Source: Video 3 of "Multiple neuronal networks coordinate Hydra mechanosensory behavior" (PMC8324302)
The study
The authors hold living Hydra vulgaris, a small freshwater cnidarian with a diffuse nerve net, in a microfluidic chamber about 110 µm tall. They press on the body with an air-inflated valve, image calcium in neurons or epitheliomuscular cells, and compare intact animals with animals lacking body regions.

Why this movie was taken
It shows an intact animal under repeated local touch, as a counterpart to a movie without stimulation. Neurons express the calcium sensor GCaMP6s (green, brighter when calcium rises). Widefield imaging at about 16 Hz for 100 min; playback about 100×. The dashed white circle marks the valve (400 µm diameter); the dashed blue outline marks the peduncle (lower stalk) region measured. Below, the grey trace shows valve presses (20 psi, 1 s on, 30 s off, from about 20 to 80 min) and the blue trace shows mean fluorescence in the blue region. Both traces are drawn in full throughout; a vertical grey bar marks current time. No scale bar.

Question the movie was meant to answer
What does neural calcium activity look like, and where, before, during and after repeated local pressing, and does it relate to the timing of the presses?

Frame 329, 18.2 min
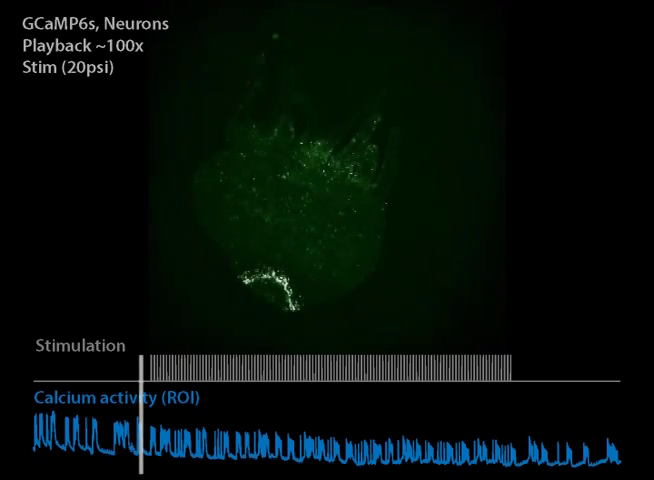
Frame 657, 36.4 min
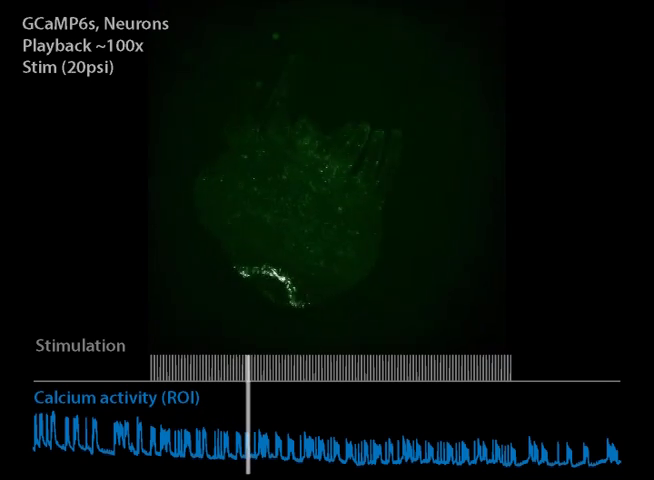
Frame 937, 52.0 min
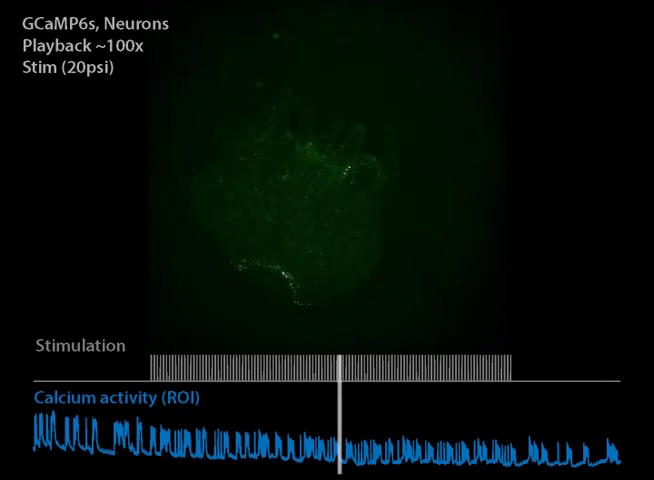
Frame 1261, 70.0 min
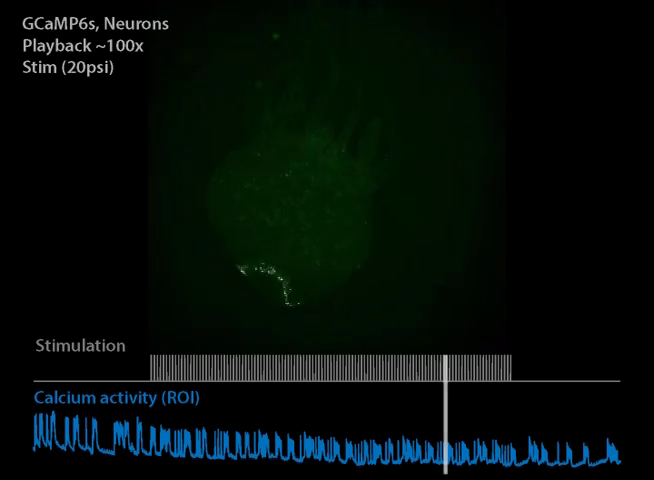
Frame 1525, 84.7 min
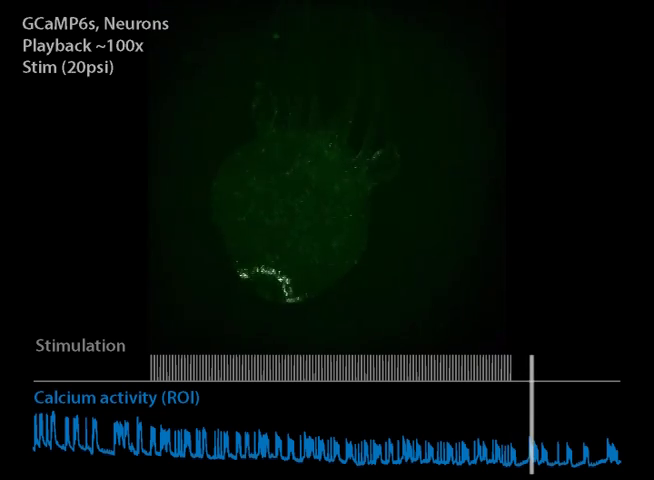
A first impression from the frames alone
Touch may repackage contraction-circuit activity into more, shorter events with little increase in total active time. The summary measured about 4.6 events per 10 min before pressing and about 7 during it, with only a slight rise in the share of time active. The trace shows bursts interleaved with trains of narrow pulses at the press interval. A circuit that carries a recovery debt after each firing would do this: an early triggered pulse spends excitability that would have fed a later, larger burst. Touch would then reset or divide an internal rhythm more than add drive to it. The redistribution is measured in one animal; the recovery mechanism is inference.

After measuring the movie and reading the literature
Touch probably adds brief contractions rather than splitting bursts
In one pressed Hydra the foot neurons fired more often and more of the firings were brief, but long bursts were not seen to become rarer (27 in 61 minutes against 9 in the first 20), so there is no good sign that touch merely splits up a fixed amount of activity.

What could not be settled comes first. The movie does not resolve single calcium pulses, so total pulse number is untested, and with one animal and a 20-minute baseline the move towards short events is not significant by itself: 2 of 11 events before, 16 of 43 during, 1 of 6 after (p=0.22-0.30).

Hydra contracts when a ring of lower-stalk neurons fires, as one pulse or as a burst. The first reader proposed that touch chops a limited supply of this activity into smaller pieces, each early pulse spending excitability that a later burst would have used.

The summary counts are there. Peduncle events went from 4.5 to 6.7 per 10 minutes and back to 4.3, with active share 0.33, 0.36 and 0.25. Activity follows the press: 0.50 of frames are active 5-10 s afterwards and 0.20 at 20-25 s (p=0.017).

Near-constant active share is weak evidence for a fixed supply. Its interval is -0.12 to +0.14, the printed trace suggests a larger rise, and the unstimulated neuronal animal fell from 0.61 to 0.36, although that recording has a large early baseline decay.

Repackaging predicts fewer long bursts. There were 9 in 20 minutes before and 27 in 61 minutes during pressing, a ratio of 0.98; the interval, 0.45-2.36, still allows a halving. I therefore simulated both ideas. At the published response probability, pulses added to an ongoing rhythm gave about 22-25 short and 23-28 long events with active share 0.67; observed were 16, 27 and 0.69. One of two backgrounds fits fully, the other slightly overpredicts short events. A rhythm reset by every pulse gave 33-38 short and 20 long, missing both counts. This tests one simple form of reset, not every partial debt.

Other measurements disagree. Against debt, response near a press did not depend on quiet time, and events after short ones were not shortened. For debt, longer events preceded longer gaps (rho 0.44), and the bisected animal had somewhat fewer long events under pressing (ratio 0.76, interval 0.35-1.67). That animal also showed the clearest rise in short events (p=0.009), while the epithelial movie showed none and video 18 was threshold-dependent. An apparent advantage after short events failed its shifted-press control.

The source paper already reports the core result, N=3 per pressure: intervals 73 to 38 s and single pulses 17% to 57% at 20 psi. It does not plot active share or recovery. Additive drive is the better reading for this animal (about 65%); the neural cause is untested and the repackaging idea is not supported.

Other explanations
1. REPACKAGING by recovery debt (the reader's). About 12%. For: pixel active share hardly above its pre-press value; longer event then longer gap in video 3 (rho 0.44, p=0.003; 0.36-0.68 by threshold; pixels 0.38, p=0.015); video 7 long events lean down (3.5/2.8/3.8 per 10 min); CI on long events allows a halving. Against: onset near a press did not depend on quiet time (rho 0.11, p=0.52) nor did evoked duration (rho 0.11, p=0.59); the next event was not shortened after a short one (median 66 s; 51 s after long); full-reset simulation misses. Partial debt is not excluded.
2. BURST-ONLY RECOVERY, as an addition to the leading view. About 20%. For: median gap after long/short events 41/10 s in video 3, 41/20 s in video 7. Against: presses 31 s apart fix the gaps after short events; video 7 correlation p=0.068; unstimulated video 4 shows 61/31 s, so it need not involve touch; shifted-press control failed.
3. DRIFT, bleaching or chance alone. About 15%. For: only p=0.057-0.30 for short events in video 3; unstimulated activity falls. Against: press locking, return after pressing, video 7, and the published N=3 result.
4. MOTION or measurement. Line thickness and threshold explain the spread in active share. Motion is unlikely: GFP animals show no press-locked peduncle signal (Figure 2 supplement 3).

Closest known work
Nearest opened: PMC8324302 (the source). Same: touch gives more frequent and more often single-pulse contractions, with more animals and 16 Hz data. Left as new: only the checks here that long events are not seen to drop and that a full-reset rhythm fits poorly, in one animal.
PMC7452734 (opened at matched passages): imaging of contraction bursts under osmolarity and other conditions; no repeated touch or refractory test in those passages.
PMC3882753 and PMC8144215 (abstract openings only): neurons and gap junctions behind spontaneous contraction; no touch interaction in the part seen.
Older Passano & McCullough and Rushforth work is cited by the sources; I did not open it, so prior reports of pacemaker resetting are not excluded.

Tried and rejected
First pixel trace contaminated by time bar and stimulus marks; second by the drawn outline before 5 min; masked in a check. 'First press after a short event always succeeds' (15/15 vs 16/27 after long) rejected: presses shifted by 1 or 2 columns give the same (11/11 vs 11/25; 10/10 vs 12/23), and a stricter gap mostly removes significance. My first report's 'long events were not replaced' was too strong: CI 0.45-2.36. A check failed on a syntax error. Video 18 threshold-dependent: events per 100 columns 8.7 to 7.5, or 6.0 to 6.4. P values are uncorrected for many tests.

